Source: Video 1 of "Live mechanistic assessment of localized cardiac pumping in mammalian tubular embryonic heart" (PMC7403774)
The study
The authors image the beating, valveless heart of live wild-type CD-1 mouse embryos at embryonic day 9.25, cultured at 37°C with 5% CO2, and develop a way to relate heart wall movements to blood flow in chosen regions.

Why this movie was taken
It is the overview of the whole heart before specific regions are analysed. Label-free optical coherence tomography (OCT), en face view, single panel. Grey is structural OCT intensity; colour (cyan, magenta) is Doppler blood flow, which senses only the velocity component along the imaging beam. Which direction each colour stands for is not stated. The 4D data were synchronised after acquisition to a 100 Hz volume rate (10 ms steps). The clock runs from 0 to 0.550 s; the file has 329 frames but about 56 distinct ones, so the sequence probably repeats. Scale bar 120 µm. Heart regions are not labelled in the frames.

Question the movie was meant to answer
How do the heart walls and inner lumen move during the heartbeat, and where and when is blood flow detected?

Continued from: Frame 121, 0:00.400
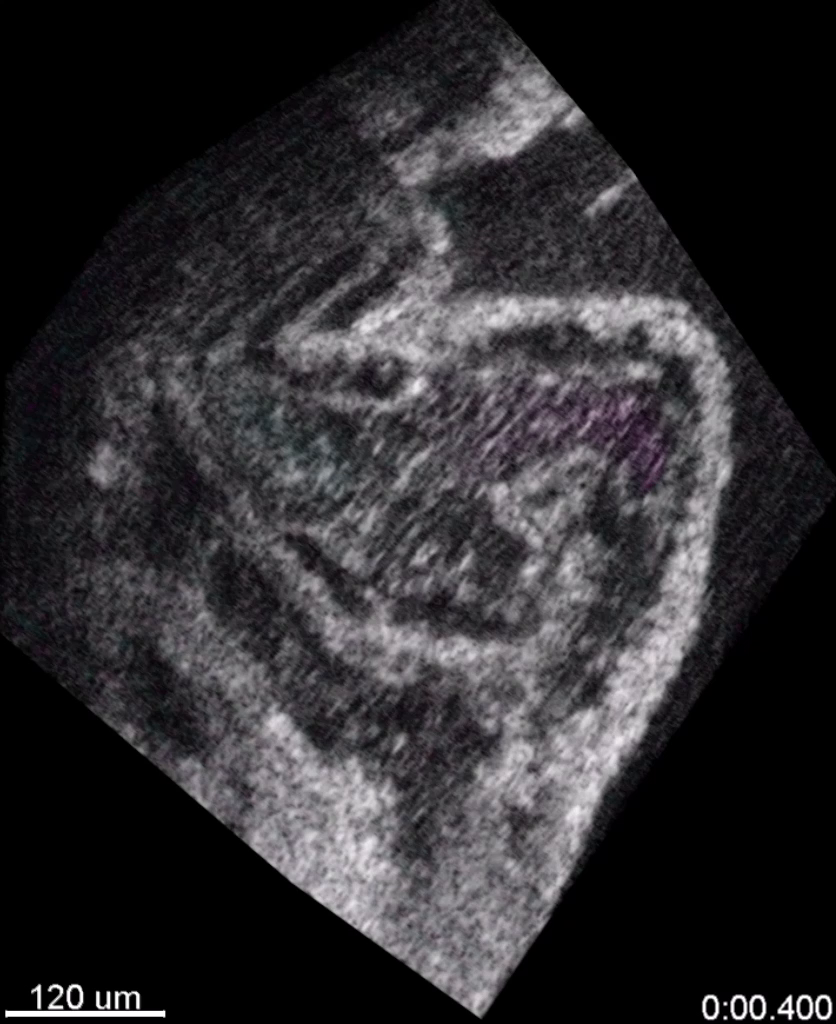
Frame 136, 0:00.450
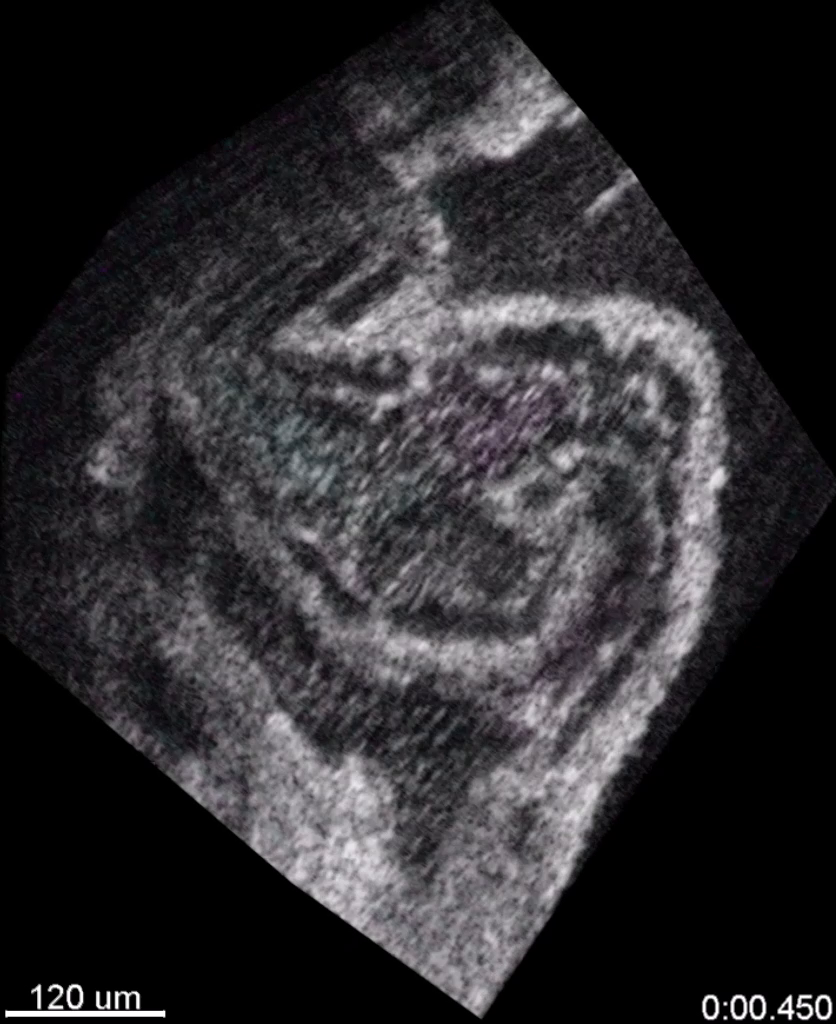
The wave of closure now passes through the bend, sending the last of the filling stream into the chamber. From 0:00.400 to 0:00.440 the bend's Doppler band shortens steadily from its upstream end, and by 0:00.450 only a compact patch remains at the inlet. Behind it the endocardium gathers into bright strands beside dark, probably jelly-filled pockets, much as in the emptied chamber. The outer myocardium at the bend moves inward by 3–5 µm as the flow is lost, while the wall beside the passage swings back outward by about 6 µm. A small myocardial contraction thus travels with the closure, and jelly probably helps seal the segment, like the cushions of an atrioventricular canal.

Upstream, relaxation has probably begun. The passage below the bend loosens into banded texture, and similar blood-like texture grows in the lower compartment. From about 0:00.430 the passage carries a faint signal of the bend's sign, opposite to its earlier forward flow. It covers bright tissue as much as dark space, so it may be the relaxing wall moving along the beam; slight backflow is also possible.

In the chamber, the far-end signal weakens slightly until about 0:00.440, then strengthens and reaches toward the centre at 0:00.450. Blood may be turning toward the exit, but the lumen stays wide, so ejection is not established.

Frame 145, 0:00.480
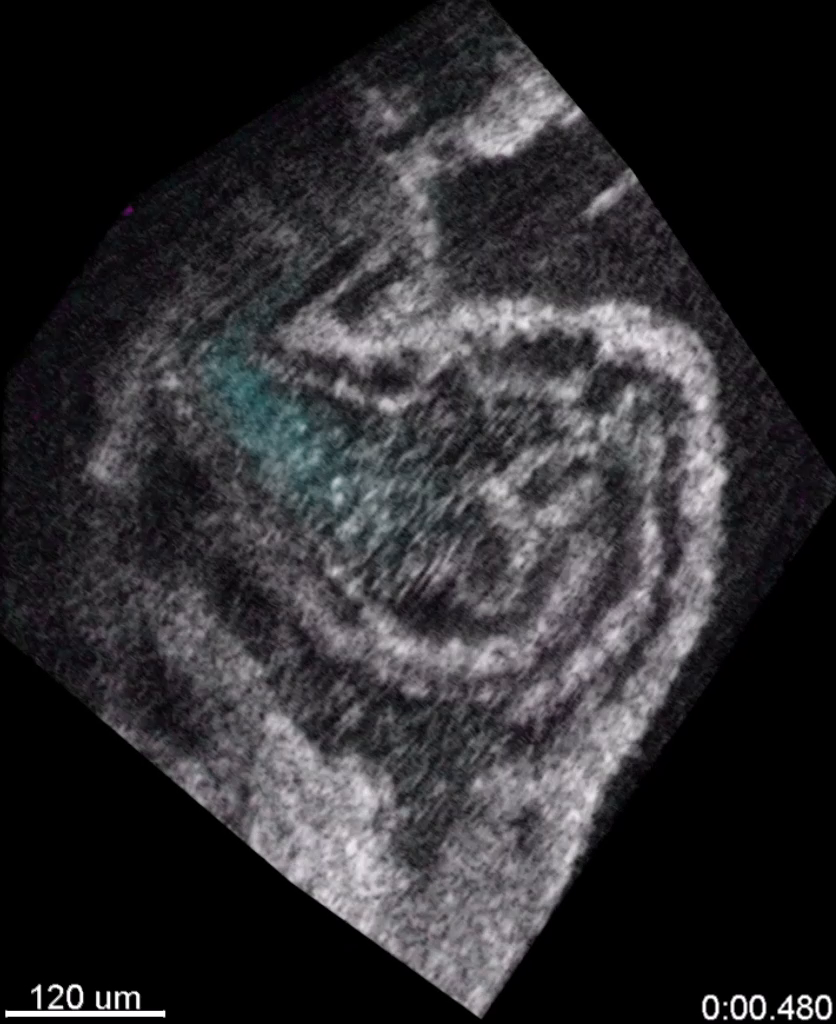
The chamber has probably switched from filling to ejection. The inlet's Doppler signal fades from 0:00.450 and is gone by 0:00.480, while the far-end flow strengthens abruptly, doubling by 0:00.460. By 0:00.480 that flow forms a continuous band from mid-chamber around the tip of the inner bend, entering the previously silent inner-bend channel. It also has the sign of the opening pulse there, which supports the earlier reading of that pulse as ejection. The far-end signal noted from 0:00.260 therefore lies on the exit route, though whether blood was already leaving then remains uncertain.

Contraction begins with the flow. The upper myocardium nearest the inlet moves inward by about 4–5 µm, while near the exit the walls are still at their widest, about 230–240 µm apart, and turn inward only after 0:00.460–0:00.470. The chamber thus starts to squeeze from its inlet side.

The endocardium around the inlet stays gathered in thick folds beside jelly-like pockets, and this closure probably limits regurgitation in a heart without valves. The faint bend-sign signal in the passage persists and spreads along the curved wall of the chamber floor, which favours wall motion, but weak backflow in the passage cannot be excluded; strong retrograde flow has been reported in E9.0 mouse hearts (PMC7712379).

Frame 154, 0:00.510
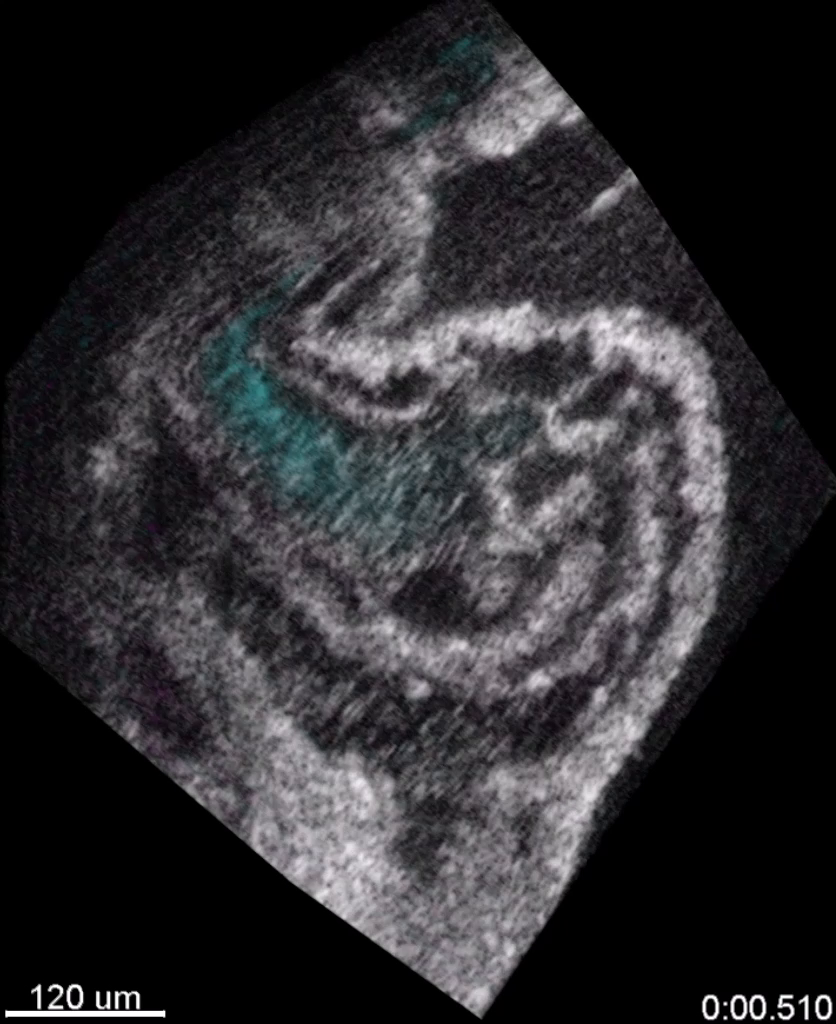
Ejection is now established: the chamber drives blood around the inner bend, and the pulse reaches the vessel beyond. The outflow's Doppler band strengthens, running farther along the exit channel and back into mid-chamber. The vessel-like region beyond, almost silent at 0:00.480, shows a trace by 0:00.490 and a clear signal by 0:00.510. This short delay supports the idea that both carry one pressure pulse, although their connection still lies out of view.

Emptying seems to start nearest the inlet. There the endocardial strands draw together and sharpen, and dark, probably jelly-filled pockets widen beneath the upper myocardium and at the floor, while the exit stays full of streaky blood. The myocardium is visibly contracting: the upper wall moves inward by about 5 µm and the opposing walls near the exit close by 12–14 µm in 30 ms. Jelly and the folding lining probably turn this modest contraction into near-complete closure.

A faint outflow-sign patch lies between the strands, where filling flow of the other sign entered shortly before. It could be blood squeezed toward the exit or slight backflow through the inlet; no outflow-sign signal is detected in the bend. Upstream, blood-like texture broadens without strong Doppler signal, consistent with slow refilling.

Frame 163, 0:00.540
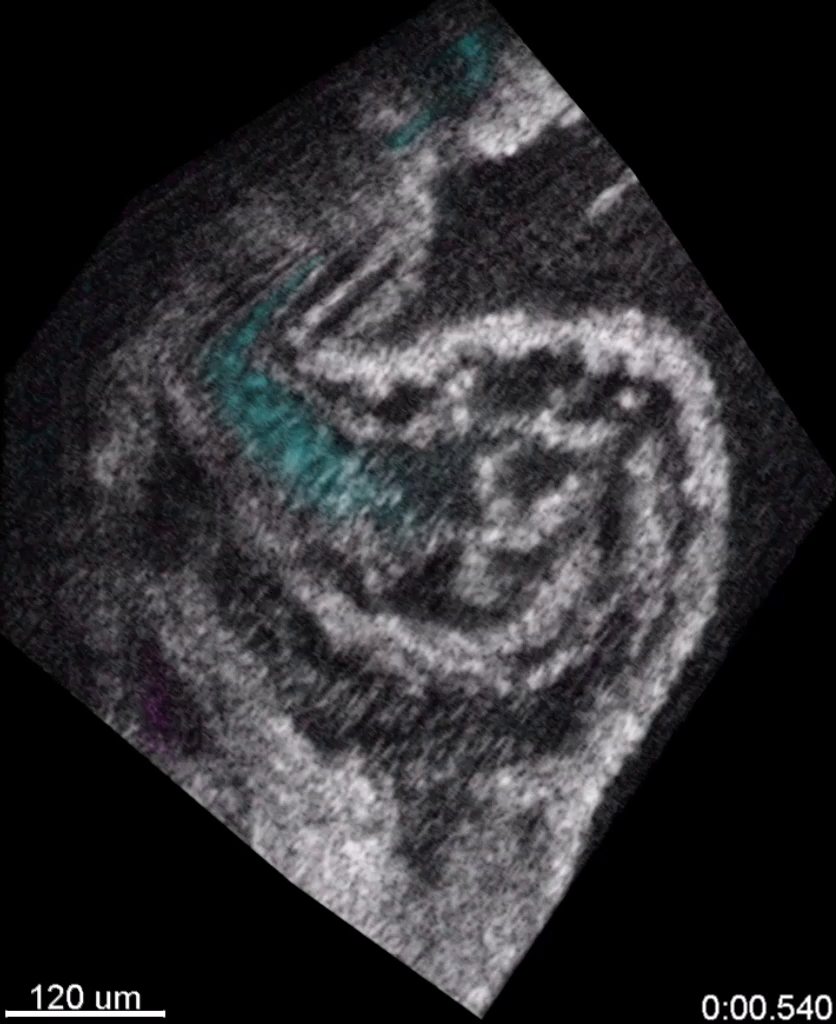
The chamber keeps ejecting, and its lumen empties progressively from the inlet side toward the exit. Between 0:00.510 and 0:00.540 the streaky blood withdraws toward the inner bend. Behind it the endocardial strands close into a tighter mesh, and the dark, probably jelly-filled pocket at the floor broadens. The myocardium near the exit now contracts fastest: its opposing walls close by another 16 µm in 30 ms, while the wall nearest the inlet has almost stopped moving. Contraction therefore sweeps from inlet to exit along with the emptying.

The outflow's Doppler band loses its mid-chamber end but stays strong around the bend and reaches slightly farther along the exit channel. The outflow-sign patch between the strands disappears as they close. That fits blood squeezed toward the exit, but closure would also end a slight backflow, so its direction stays unresolved.

The vessel-like region beyond brightens and lengthens, while the opposite-sign flow in the far tissue strengthens further. Both were active in the opening frame, so both are probably vessels receiving the same beat-locked pulse. The heart has nearly returned to that opening state, suggesting a cycle of about 0.55 s, or roughly 110 beats per minute. Upstream, blood-like streaks persist without clear Doppler flow, so that compartment is probably filled for the next contraction.

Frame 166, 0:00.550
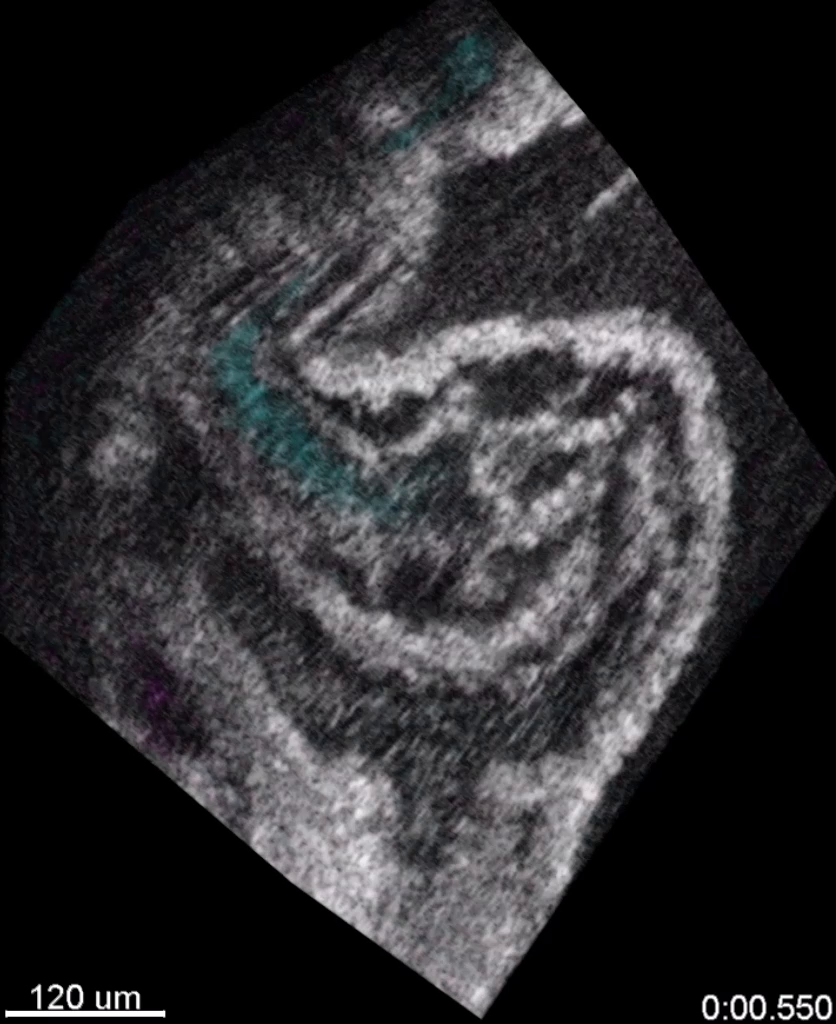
The chamber is finishing its ejection, and the outflow pulse has passed its peak. In this last step the inner-bend Doppler band narrows and dims, the vessel-like region beyond dims slightly but stays bright, and the opposite-sign flow in the far tissue holds. That fits a pulse declining first at the heart and later downstream.

Beside the exit, the endocardium sharpens into a thin V-shaped strand and the dark, probably jelly-filled pocket above it widens. The upper myocardium is drawn further inward, and near the inner bend the opposing walls approach by about 15 µm. Closure has therefore reached the exit end of the chamber, completing the inlet-to-exit sequence.

This frame repeats the opening image, because the synchronised beat is played as a loop, so the match is built in. The heart changes more in this step than in any other 10 ms step, so a little of the beat is probably missing at the join: the decline looks too abrupt, and the true period may be slightly longer than 0.55 s.

Over the cycle, closure and a small inward movement of the myocardium pass from the lower compartment through the passage and bend to the chamber, which favours contraction-driven transport, although suction during early filling is not excluded.

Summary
The embryonic heart moves blood by emptying successive segments of a looped, valveless tube. Contracting myocardium acts through what is probably soft cardiac jelly to fold the endocardium and close the lumen. From 0 to 0.070 s the chamber, probably a primitive ventricle, finishes ejecting through the inner bend and collapses, while flow in the lower compartment is already building. Flow then appears in the outer bend (by 0.110 s) and the chamber inlet (0.130–0.150 s). The chamber fills until about 0.45 s as its lining spreads, its walls move apart and the jelly-like spaces thin. A wave of small inward wall movement, about 7–18 µm, runs along the outer wall: it peaks beside the lower compartment near 0.28 s, beside the passage at 0.34–0.40 s and beside the bend at 0.43–0.51 s, roughly 1 mm/s in this plane. Closure passes through the bend by 0.450 s. Ejection begins around 0.460–0.480 s, reaches the vessel beyond by 0.490–0.510 s, and empties the chamber from inlet to exit as its walls close in the same order. The 0.550 s frame repeats the 0.000 s image because one synchronised beat is looped. The step across the join is unusually large, so the cycle is about 0.55 s or slightly longer.

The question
The movie answers this partly. The lumen changes most: it is collapsed into strands at 0.110 s, broadly filled at 0.340 s and emptying again at 0.550 s. The myocardium moves less but clearly: between about 0.080 and 0.460 s the chamber's opposing walls go from about 160 to 228 µm apart near the exit, and from about 190 to 240 µm nearby. Doppler flow is detected in the lower compartment and bend at 0.110 s, most strongly from bend to chamber at 0.330–0.350 s, and through the exit at 0.480 and 0.550 s. Wall movement and closure follow one another from the lower compartment to the passage, bend and chamber, which supports contraction-driven transport. One plane cannot measure volume, pressure or out-of-plane wall motion. Doppler misses slow or cross-beam flow and its sign is uncalibrated, so silence does not mean stasis, and pushing cannot be fully separated from suction.

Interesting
1. The chamber's walls close by only about 22–30%, yet its lumen collapses almost completely into strands. This is what a thick jelly filler is calculated to achieve in embryonic heart tubes (PMC6463132), and the strands may be tethers or early trabeculae. I am fairly confident of the wall and lumen change, less of the mechanism. Measure lumen, jelly and wall volumes in 4D, label the endocardium, and soften the jelly with hyaluronidase.

2. Flow into the bend starts at 0.070–0.110 s, as the chamber's upper wall moves outward and before the lower compartment's wall has moved in by more than 2–3 µm. Upstream inward movement then runs from about 0.110 to 0.280 s, and flow peaks as the passage narrows at 0.310–0.350 s. Filling may therefore begin with chamber recoil and continue by upstream push; pushing and suction phases are both reported for E9.25 mouse ventricles (PMC9409458). My confidence in the cause is low. Combine pressure measurement with 4D wall tracking, or pause the atrium optogenetically.

3. The bend closes by about 0.450–0.480 s, just before strong ejection, and jelly-backed folds there may act as a temporary valve. The seal may not be perfect: a faint reversed-sign signal lies in the passage from 0.430 to 0.530 s, probably mostly wall motion, and another near the inlet around 0.510 s. Strong retrograde flow is known at E9.0 (PMC7712379). My confidence is moderate. Image the flow from several beam angles and test embryos with reduced cushion matrix.

